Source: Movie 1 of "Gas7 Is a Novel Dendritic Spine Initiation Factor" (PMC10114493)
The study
The authors use cultured rat hippocampal slices and primary neurons to ask whether a membrane-binding BAR domain protein responds to neuronal activity, and whether it has a role in forming dendritic spines.

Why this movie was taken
To follow Gas7 in the same dendrite before and after bicuculline (30 µM), used to activate excitatory neurons. A pyramidal neuron in a rat organotypic hippocampal slice (12 days in vitro) expresses GFP-tagged Gas7 and the red fluorescent protein tdTomato. Two-photon imaging, one stack every 3 min. Top row: before treatment; bottom row: same dendrite after bicuculline; each row covers 15 time points (45 min), and the rows play side by side. Left: GFP-Gas7 in inverse grey, so darker means more signal. Right: merge, GFP-Gas7 green, tdTomato red. No clock or scale bar is visible in the frames supplied; the file holds more frames than time points, so some may be repeated or blended. There is no vehicle-treated panel.

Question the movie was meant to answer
Does the distribution of GFP-Gas7 along the dendrite differ before and after bicuculline, and if so, how, where and when?

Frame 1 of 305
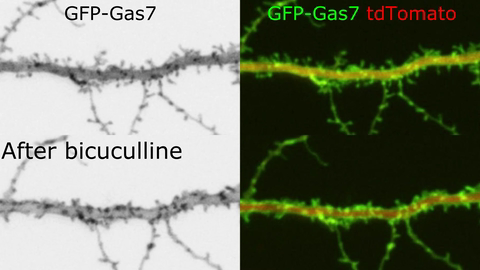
A hippocampal pyramidal neuron receives most of its excitatory input on spines, small actin-filled protrusions of its dendrites. Here a thick dendrite studded with protrusions gives off or is crossed by several thin, spiny processes. tdTomato fills the cytoplasm and so reports local volume, strongest in the wide shaft. GFP-Gas7 reports an F-BAR protein; F-BAR domains from other work bind and bend membrane, often alongside actin regulators, so local Gas7 clusters could mark sites where the membrane is being shaped. Bicuculline blocks GABA-A receptors, lifting inhibition so that recurrent excitation should raise firing and calcium entry. The test is whether Gas7 moves in response.

Before treatment, Gas7 is already uneven: relative to tdTomato it is enriched in protrusions and at the shaft edge, with one strong patch beside the base of a thin process, but much of the shaft carries a fairly smooth pool. At the start of the treated series, the same dendrite has a paler shaft pool with more distinct Gas7 spots along it. This fits soluble Gas7 gathering into membrane clusters, though a change in focus, expression or display scaling could contribute. Single frames cannot yet show whether these spots are stable or newly forming.

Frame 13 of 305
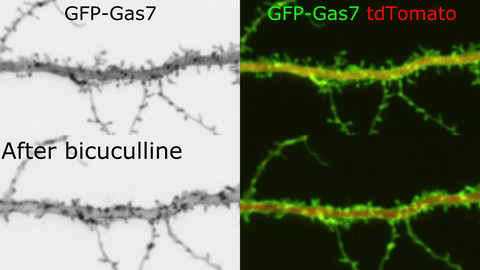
Neither the untreated nor the treated dendrite changes visibly here: the protrusions, the Gas7 patch beside the base of the thin process and the Gas7 spots along the treated shaft all keep their places and strength. Each stack is held on screen for about 15 movie frames, so this stretch shows a single stack. The stillness says nothing about how stable the spots are, or how fast Gas7 exchanges between cytosol and membrane. At that rate the file has room for about 20 stacks in each row, more than the 15 stated, so times are best counted as 3 min per stack.

The contrast between a smoother shaft pool before treatment and a more spotted one after it is therefore already present in the first treated stack. If bicuculline caused it, Gas7 had redistributed before or during that first acquisition. The delay after adding the drug is not given, so this cannot be timed, and whether spots build up further or turn over must come from later stacks.

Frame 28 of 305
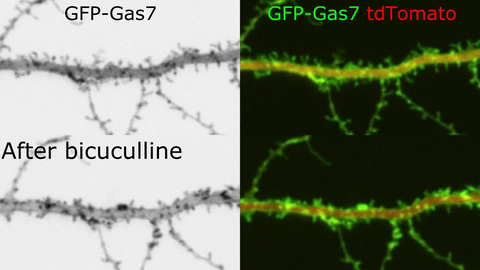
In the treated dendrite, Gas7 gathers into larger, denser clusters within one stack interval, about 3 min. A strong cluster now sits on the shaft edge where only a weaker streak lay before, and bulky Gas7-rich knobs appear near the base of the middle thin process. Patches also strengthen toward both ends of the shaft, while several small spots along its middle fade. The spots are therefore dynamic, at least in part.

This is too fast for new synthesis to be a likely source, so existing Gas7 is probably being recruited from the cytosol or nearby membrane, perhaps through calcium signalling or local actin and lipid changes. The edge cluster has little matching tdTomato, which argues against a simple gain in volume, though a small focus shift could contribute.

Before treatment, the same step brings no comparable clustering: the shaft pool stays smooth and the patch persists. One protrusion fades there, possibly by leaving the imaged depth.

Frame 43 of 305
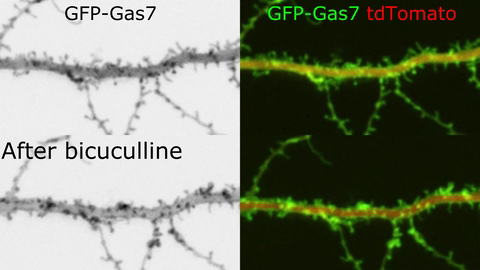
In the treated dendrite, Gas7 now redistributes between sites rather than simply accumulating. The strong shaft-edge cluster keeps its density while its outline changes, and the dense patch at the right-hand end of the shaft thins. Nearby, a group of Gas7-rich protrusions on the upper edge becomes more prominent, and one of them now reaches farther out with a dense, club-shaped tip. On the lower edge, just right of the left thin process, a stubby Gas7-rich bump becomes a stalked protrusion with a small head. On the middle thin process Gas7 leaves the knobs nearest the shaft and builds a bulkier clump slightly farther out, and it thickens near the base of the neighbouring process. All this happens in one early step, a single stack interval, and then holds.

Such turnover suggests that Gas7 assemblies form and partly disperse within minutes, probably through exchange with a mobile pool as local actin or membrane lipids change. The two protrusions could be extending from Gas7-rich sites or tilting into the imaged depth; tdTomato is too faint there to decide.

Before treatment, the shaft pool and basal patch barely change, and a similar lower-edge protrusion was already present. Gas7 is therefore more mobile after bicuculline, although the treated dendrite as a whole also moves somewhat more between stacks.

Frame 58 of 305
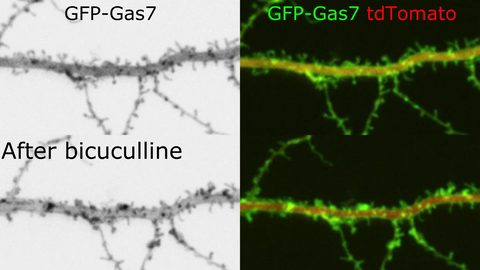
In the treated dendrite, Gas7 now mostly holds the sites it has already occupied, with smaller exchanges around them. The shaft-edge cluster and the Gas7-rich protrusions on the upper edge persist, and the patch toward the left end of the shaft becomes more compact and stands out more strongly against tdTomato. On the middle thin process the clump slims and its knobs separate, while Gas7 stays dense near the base of the neighbouring process. These shifts come early, in one stack interval, then hold.

Clusters that outlast a 3-min interval while changing in density are more likely anchored assemblies exchanging with a mobile pool than passing cargo. Local actin or membrane lipids may hold them in place, but neither is labelled. The stalked protrusion on the lower edge also persists with its head, but it cannot be called a new spine, since the untreated dendrite carries a similar one there.

Before treatment, the basal patch also persists and the shaft pool stays smooth, so long-lived Gas7 sites do not require bicuculline. The shaft carries about as many Gas7 spots in either condition; the difference lies in how dense they are over the pool and how much they remodel.

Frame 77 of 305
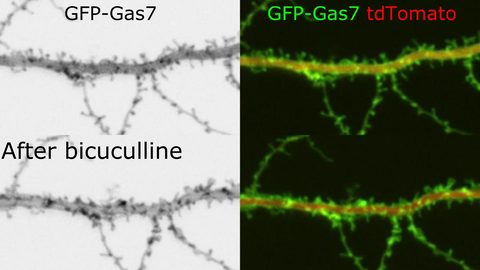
In the treated dendrite, Gas7 partly disperses from its densest sites while others hold, so turnover continues without net build-up. The compact patch toward the left end of the shaft holds at first, then loosens in the latest stack. The clump on the middle thin process resolves, in two steps, into a row of separate small knobs, and the Gas7-rich protrusions on the upper edge become less dense. Gas7 stays concentrated at the shaft-edge cluster and near the base of the left thin process. Gas7 is probably being released to the mobile pool at some sites while remaining anchored at others, though part of this could be a focus shift, as the latest stack also moves slightly.

A faint, branched tuft beyond the edge cluster becomes clearer. It was already dimly present, so it may be entering the imaged depth rather than growing; it is not evidence of a new spine.

Before treatment, the smooth shaft pool and basal patch persist with little remodelling.

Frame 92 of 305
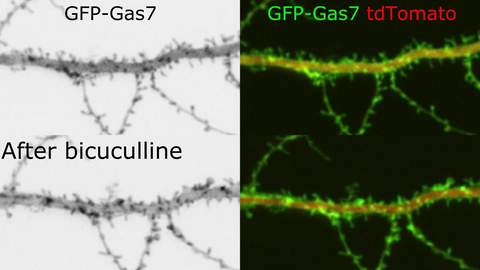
After bicuculline, Gas7 shifts among existing sites again, after several held frames and in one step at the end, probably a single stack interval. The shaft-edge cluster becomes smaller and less dense, while the patch toward the left end of the shaft tightens again. On the upper edge, a splayed protrusion draws into a shorter, Gas7-denser form. Between this group and the edge cluster, a short Gas7-rich protrusion becomes clearer. Loosening followed by tightening at the left patch suggests a persistent site that gains and loses Gas7, although a focus change could mimic part of this.

Before treatment, a protrusion on the right-hand thin process gains a distinct rounded tip in the same step, while the shaft pool and basal patch stay steady. Protrusions therefore remodel, or tilt into view, without the drug, probably through ordinary actin turnover. The newly clear treated protrusion alone therefore cannot be credited to bicuculline; the more specific difference remains Gas7 remodelling at shaft-associated clusters.

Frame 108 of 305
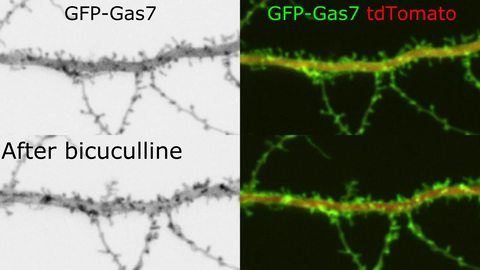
After bicuculline, Gas7 condenses again at sites it has used before, in one late step after a long unchanged hold, probably a single stack interval. The patch toward the left end of the shaft becomes denser, and a compact spot strengthens near the right-hand end, where an earlier patch had broken up. The shaft-edge cluster loses density over the same step. Repeated gain and loss at the same places suggests that local membrane or actin scaffolds persist while Gas7 comes and goes from a mobile pool, rather than new sites opening at random.

The faint branched tuft beyond the edge cluster sharpens and now looks joined to the shaft by a stalk. It could be an outgrowing protrusion taking up Gas7, but the dendrite also shifts slightly, so the tuft may simply have moved into the imaged depth.

Before treatment, the smooth shaft pool and basal patch hold; the rounded tip on the right-hand thin process becomes less distinct, so that change was short-lived.

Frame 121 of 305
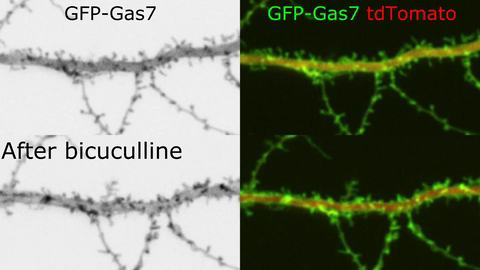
Gas7 shows no visible redistribution in either condition over this stretch. After bicuculline, the dense patch toward the left end of the shaft, the compact spot near the right-hand end, the loosened shaft-edge cluster and the branched tuft all keep their places and strength. Before treatment, the smooth shaft pool and basal patch are equally unchanged.

Because even the finest protrusions stay identical, this is probably one stack held on screen, so the stillness is not evidence that the newly condensed patches are stable or that exchange with the mobile pool has paused. The next stack must show whether these patches persist or loosen again, as the left one did before, and whether the tuft extends or merely shifts in depth.

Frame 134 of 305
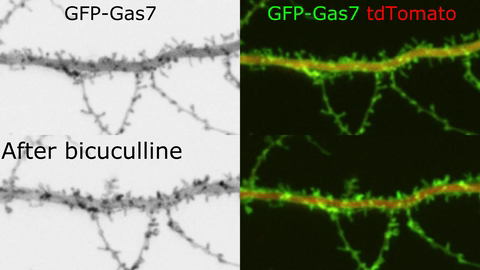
After bicuculline, Gas7 redistributes again in one early step, a single stack interval, then the distribution holds. The patch toward the left end of the shaft loosens after its latest condensation, while Gas7 becomes denser in short protrusions on the upper edge. The shaft-edge cluster recovers as well. It has narrowed from a broad patch to a compact knob that sits just right of the branched tuft, at the place where it first formed. Gain and loss at neighbouring sites in the same step fits local exchange with a mobile pool better than a uniform rise in membrane binding, although the dendrite also shifts slightly, so focus may contribute.

The tuft does not extend; its outline blurs and its stalk becomes less distinct. This weakens the idea of an outgrowing protrusion and favours movement through the imaged depth.

Before treatment, the shaft pool and basal patch stay steady, but a side protrusion on the left thin process lengthens. Protrusion motility, or tilting into view, again occurs without the drug and without comparable Gas7 clustering on the shaft.

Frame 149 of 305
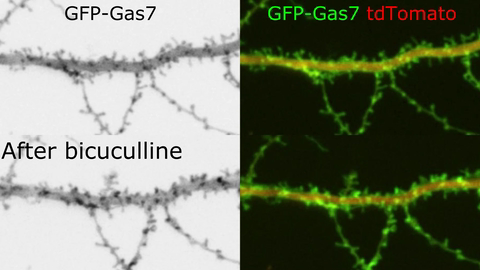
After bicuculline, Gas7 rises a little in the shaft itself, again in one early step, a single stack interval, and then holds. The site near the right-hand end condenses once more and several Gas7 spots stand out over the middle of the shaft, but the pool between the spots also gains Gas7, by roughly 7%, while tdTomato hardly changes. The patch toward the left end stays loosened and the knob just right of the tuft pales slightly. Some Gas7 may therefore be returning from edge sites to the shaft pool. The whole dendrite also shifts in this step, however, so a slightly different depth could expose more of the upper or lower shaft membrane.

The branched tuft regains a sharper outline without clear lengthening, which again favours movement through the imaged depth over outgrowth. No spine can be seen emerging from a shaft spot.

Before treatment, small protrusions on the thin processes change shape slightly, while the basal patch persists and the shaft pool remains comparatively smooth.

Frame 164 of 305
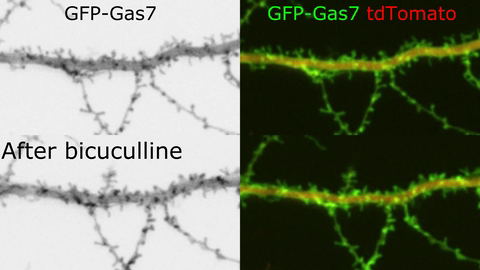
After bicuculline, Gas7 fills in along most of the shaft while some dense sites lose it, so the dendrite becomes less patchy in one early step. The shaft pool gains about another 9% in Gas7 with almost no rise in tdTomato. Meanwhile a Gas7-rich knob on the upper edge, opposite the bases of the middle and right thin processes, largely disappears, the compact spot near the right-hand end loosens, and the knob on the upper edge to the left of the tuft becomes thinner and paler. The compact cluster just right of the tuft and several spots along the middle of the shaft persist. Loss from knobs beside a gain in the pool fits release of membrane-bound Gas7 into the mobile pool. A change in depth could still account for part of it.

The tuft keeps its branched outline with only a faint, hazy cap, which is not convincing outgrowth.

Before treatment, short side protrusions on the middle thin process change shape, but the basal patch and smooth shaft pool hold. Protrusion motility again occurs without comparable Gas7 remodelling on the shaft.

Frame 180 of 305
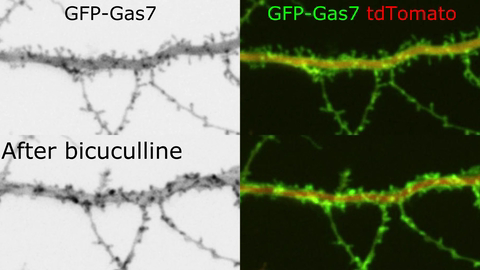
After bicuculline, Gas7 makes its largest redistribution since the first treated interval: it leaves the shaft's diffuse pool, which had been filling, and concentrates along the membrane margins. The change comes in one early step, a single stack interval, and then holds. The shaft core becomes paler in Gas7, by about 7%, so tdTomato dominates it, while dense Gas7 bands line both edges of the right-hand shaft and elongated streaks run obliquely across it. The cluster just right of the tuft becomes compact and dense again, and the patch toward the left end condenses slightly.

Loss from the core alongside gain at the edges is what recruitment from cytosol to membrane would produce, and the tdTomato core does not widen to suggest swelling. The streaks may be F-BAR assemblies on the upper or lower membrane, or ridges there; in other work purified Gas7 forms sheets on flat membrane (PMC6802115), so strong curvature is not needed. The dendrite also shifts, however, and a tilt or depth change could bring neighbouring membrane or a crossing process into view.

Individual protrusions on the right-hand upper edge merge into the Gas7 band, so spine formation cannot be judged there. The stalked protrusion on the lower edge has shrunk back to a stub. Before treatment, the smooth pool and basal patch hold.

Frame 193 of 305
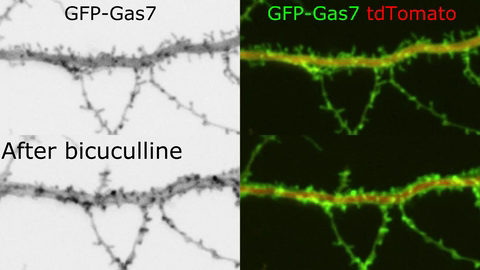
After bicuculline, Gas7 largely keeps its new arrangement at the membrane into the next stack, while the density within it shifts. The right-hand shaft still has a Gas7-poor, tdTomato-rich core between Gas7-rich edges, so the redistribution outlasts a single stack. This strengthens the case for real recruitment, although a lasting tilt or depth change remains possible. In one early step, the edge bands and oblique streaks become more broken up, while two sites tighten: the spot near the right-hand end, and the cluster just right of the tuft, now a round, dense head. The left-end patch holds about the same density, and the pattern then stays.

Continuous bands giving way to separate spots could mean that membrane-bound Gas7 is gathering into local assemblies, probably while still exchanging with a mobile pool. The tuft shows sharper side branches along its stalk but does not clearly lengthen, so outgrowth remains unproven.

Before treatment, protrusions on the thin processes change slightly in shape, but the smooth shaft pool and basal patch persist.

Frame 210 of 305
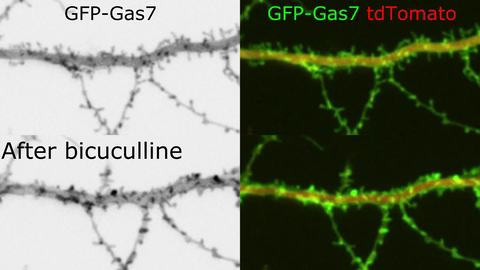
After bicuculline, Gas7 concentrates further into a few dense foci, in one early step (a single stack interval) that then holds. The round head just right of the tuft, the site of the original shaft-edge cluster, grows denser still, and the spot near the right-hand end of the shaft strengthens again. Gas7 also thickens in the protrusions on the right-hand upper edge, while several small spots and streaks along the shaft fade. The shaft keeps its tdTomato-rich, Gas7-poor core, so the marginal arrangement has now lasted through a further stack.

Gain at a few sites beside loss at many suggests that assemblies compete for a limited mobile pool, or that small ones coalesce; 3-min sampling cannot separate these.

A thin, hooked protrusion now stands out beside the base of the right thin process, where only a faint haze lay in the stack before. It could be a filopodium growing out, but the untreated dendrite carries a simple thin protrusion at the same place, and a faint one was briefly visible early after treatment, so it may be entering the imaged depth. The tuft also blurs and gains a hazy cap, more like a depth change than growth.

Before treatment, protrusions change slightly, while the basal patch and smooth shaft pool persist.

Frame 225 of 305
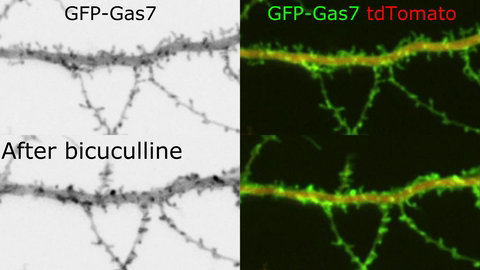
After bicuculline, Gas7 mostly stays at the dense sites formed in the previous stacks, but begins to refill the shaft core, in one early step (a single stack interval) that then holds. The pool gains about 8% in Gas7 with little rise in tdTomato, so the contrast between core and edges weakens. The dense head just right of the tuft persists but becomes slightly smaller, and the focus near the right-hand end of the shaft becomes more elongated. A head that survives several stacks is more likely Gas7 anchored at a lasting site than passing cargo, with modest exchange around it.

The hooked protrusion beside the base of the right thin process becomes stronger, with a knob and a faint tail beyond it. A tail that appears first as haze could be a growing tip or a process rising into the imaged depth. Knobs along the middle thin process stand out more distinctly as side protrusions, through remodelling or a small tilt. The tuft's hazy cap extends and bends, and its blur likewise makes movement through the imaged depth as likely as growth.

Before treatment, the smooth shaft pool and basal patch persist with only slight changes in the protrusions.

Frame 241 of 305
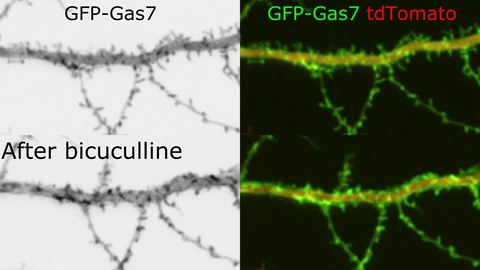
After bicuculline, Gas7 shifts from compact foci back to elongated assemblies along the shaft, in one early step (a single stack interval) that then holds. The dense head just right of the tuft shrinks to a smaller, paler knob, and the focus near the right-hand end gives way to oblique streaks. Streaks also lengthen along the left part of the shaft, and Gas7 strengthens near the base of the left thin process. The shaft core keeps the fuller Gas7 pool it regained in the previous stack.

The site just right of the tuft has carried Gas7 since the first treated interval, with several dips, so its scaffold appears to outlast any one load of Gas7. The oblique streaks recall the large redistribution seen earlier, perhaps membrane ridges that repeatedly recruit Gas7. The dendrite shifts again, however, so a recurring tilt could expose the same membrane.

The hooked protrusion beside the base of the right thin process persists, and its faint tail reaches farther. A separate short protrusion stands out more below the right-hand shaft, but a bump was already there. Before treatment, the basal patch and smooth shaft pool persist.

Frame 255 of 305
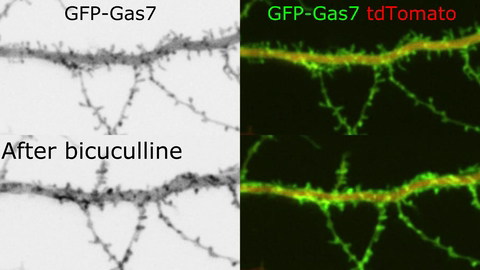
After bicuculline, Gas7 gathers again at sites it had left or thinned from, in one early step (a single stack interval) that then holds. The knob just right of the tuft regains a dense head, Gas7 thickens along the upper edge where the right-hand shaft bends, and the streak near the base of the left thin process becomes darker and more continuous. Return to the same site after one weak stack suggests that its membrane or actin scaffold outlasts any one load of Gas7, although a small refocus could also restore the signal. The oblique streaks persist, but the pool between them rises a little too, so the shaft core is no longer clearly poor in Gas7.

The short protrusion below the right-hand shaft survives, now with a more distinct Gas7-rich head. The hooked protrusion beside the base of the right thin process keeps its knob while its tail fades, so it does not extend steadily. The tuft shows rung-like side knobs along a stalk, so it is more probably a thin spiny branch moving through the imaged depth than the outgrowing protrusion I had considered.

Before treatment, only small protrusions change slightly; the basal patch and smooth shaft pool persist.

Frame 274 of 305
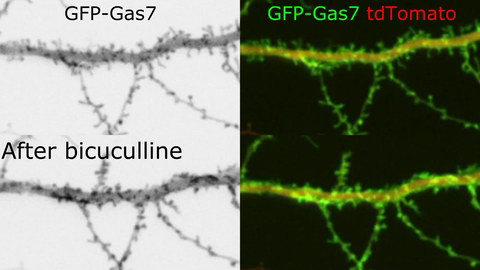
After bicuculline, Gas7 becomes more even along the shaft while still moving among established membrane sites, in an early step and then a late one, with a hold between. The shaft core now holds slightly more Gas7 relative to tdTomato than the untreated shaft, so the earlier Gas7-poor core has refilled. The thick band on the upper edge where the right-hand shaft bends thins early, and Gas7 draws into longer oblique streaks toward that end. The dense head just right of the tuft survives the early step but pales in the late one. Its loss as the pool refills fits a scaffold that releases Gas7, though a small depth shift could contribute.

The hooked protrusion beside the base of the right thin process becomes longer and beaded across the two steps, with small side knobs, and is now about as long as the shaft is wide. It is the best candidate here for an outgrowing process. tdTomato rises with Gas7 along it, however, and each stretch appears first as haze and then sharpens, as in the tuft, so a thin spiny branch rising into the imaged depth remains as likely. The short protrusion below the right-hand shaft persists.

Before treatment, the basal patch, the smooth pool and the small loop on the far-right process persist. A protrusion where the shaft bends gains a dense Gas7 tip in the late step, so a protrusion can take up Gas7 without bicuculline.

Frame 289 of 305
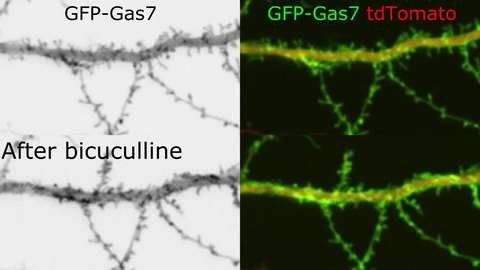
After bicuculline, Gas7 again loosens from its most elongated assemblies, in one late step (a single stack interval) after a long hold. The long oblique streak on the right-hand shaft breaks into shorter, paler pieces, and the left-end patch has thinned. The pool between them stays full, so the clusters now stand out less from the shaft than at any earlier time after treatment. The streaks are therefore probably exchangeable assemblies rather than a permanent coat, although the dendrite also shifts slightly. The short protrusion below the right-hand shaft persists but loses its dense Gas7 head.

The beaded protrusion beside the base of the right thin process sharpens and its far end becomes stronger; it is now longer than the shaft is wide. The tuft's upper part becomes denser too without lengthening. Both changes suit spiny branches rising through the imaged depth, but growth of the beaded protrusion is not excluded.

Before treatment, the basal patch, the few Gas7 spots where the shaft bends and the loop on the far-right process all persist. The protrusion at the bend loses the dense Gas7 tip it had just gained, so brief loading of a protrusion occurs without bicuculline. The difference is therefore one of degree.

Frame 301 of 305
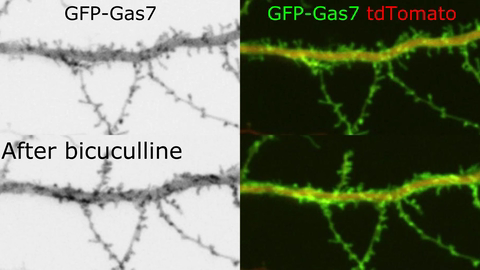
Gas7 shows no visible redistribution in either condition. This is the final stack held on screen, so the stillness does not mean that exchange has stopped.

The series therefore ends with a difference of degree. After bicuculline, Gas7 still lies in patches and oblique streaks along the shaft and its edges, but the pool between them has refilled to about the untreated level, so the contrast is weaker than early in the treated series. Before treatment, the shaft keeps a smoother pool with the basal patch and a few small spots. Across the treated series, sites repeatedly gained and lost Gas7 between stacks, which fits recruitment from a mobile pool to lasting membrane sites, with partial return to the pool later. Without a vehicle control, elapsed time, repeated imaging and depth shifts remain alternatives. The beaded protrusion beside the base of the right thin process is the one possible new outgrowth, but it cannot be told from a branch entering the imaged depth, and no dense Gas7 cluster is clearly seen turning into a spine. A role in spine formation is therefore not shown here.

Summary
Gas7 is a membrane-binding F-BAR protein, so its local density reflects a balance between a diffuse pool and assemblies at membrane or actin-rich sites. Before treatment, this pyramidal dendrite keeps a fairly smooth Gas7 pool, a lasting patch at the base of a thin process, and Gas7-rich protrusions that move modestly.

Each row shows 20 distinct stacks, more than the 15 stated; times here count 3 min per stack from the first treated one. That stack already shows a paler shaft pool with denser spots. By about 3 min larger clusters form, including one on the shaft edge, and contrast is strongest until about 12 min. Until about 21 min Gas7 repeatedly leaves and regains the same sites. The shaft pool then refills (about 27–30 min), empties again as Gas7 moves into edge bands and streaks (about 33 min), and Gas7 gathers into a few dense foci (about 36–42 min). From about 42 min the pool refills once more and the foci fade. Repeated loading probably reflects exchange between a mobile pool and lasting membrane sites, perhaps as activity alters calcium, lipids or actin.

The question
Yes, the distribution differs, and the movie answers partly. After bicuculline, Gas7 forms denser, more changeable clusters at shaft edges, along the shaft and in some protrusions. The shaft has about as many spots as before, but they stand out more: the brightest shaft pixels are about 1.8 times the shaft median at 3–12 min, against 1.4 before treatment, and shaft Gas7 changes about 1.5 times as much between stacks. The difference is present in treated frame 1, grows by frame 28, rises again at frames 168–213, and has largely waned by frame 301 (about 1.5). It is a fluctuating, partly reversing response, not steady accumulation. With one dendrite, no vehicle control, an unstated drug delay and a treated dendrite that also moves more, bicuculline cannot be proven the cause. No spine clearly forms from a cluster.

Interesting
1. The shaft-edge cluster that forms by frame 28 and the dense head right of the tuft are the same site. It starts as a broad patch, narrows to a round head, loses and regains Gas7, and fades by frame 274, so a local scaffold may outlast any one load of Gas7. Fairly sure of the site, less of the scaffold. In the companion bicuculline movie Gas7 and LifeAct clusters coincide on the shaft and a filopodium grows from one, so actin is a good candidate. Faster imaging with an actin marker and FRAP of the head would test this.

2. The treated tuft looks longer at the end than at the start, but a similar branched structure lies at the same place in untreated frame 1 and fades there in both channels. It is probably an existing spiny branch changing depth; fairly sure. A beaded protrusion beside the base of the right thin process appears at frame 198 and reaches more than a shaft width by frame 289. A shorter thin protrusion lies there before treatment, so outgrowth and a depth change are both possible. Full z-stacks with a membrane marker would decide.

3. The Gas7-poor core is temporary. Gas7 relative to tdTomato in the shaft core is about 0.8 early after bicuculline, against 0.88 before, and reaches about 0.93 at the end, while tdTomato does not fade. Gas7 probably returns to the cytosol as clusters release it, though a depth or display change is possible; moderately sure. Raw intensity ratios, a vehicle series, and bicuculline with TTX or washout would separate these.

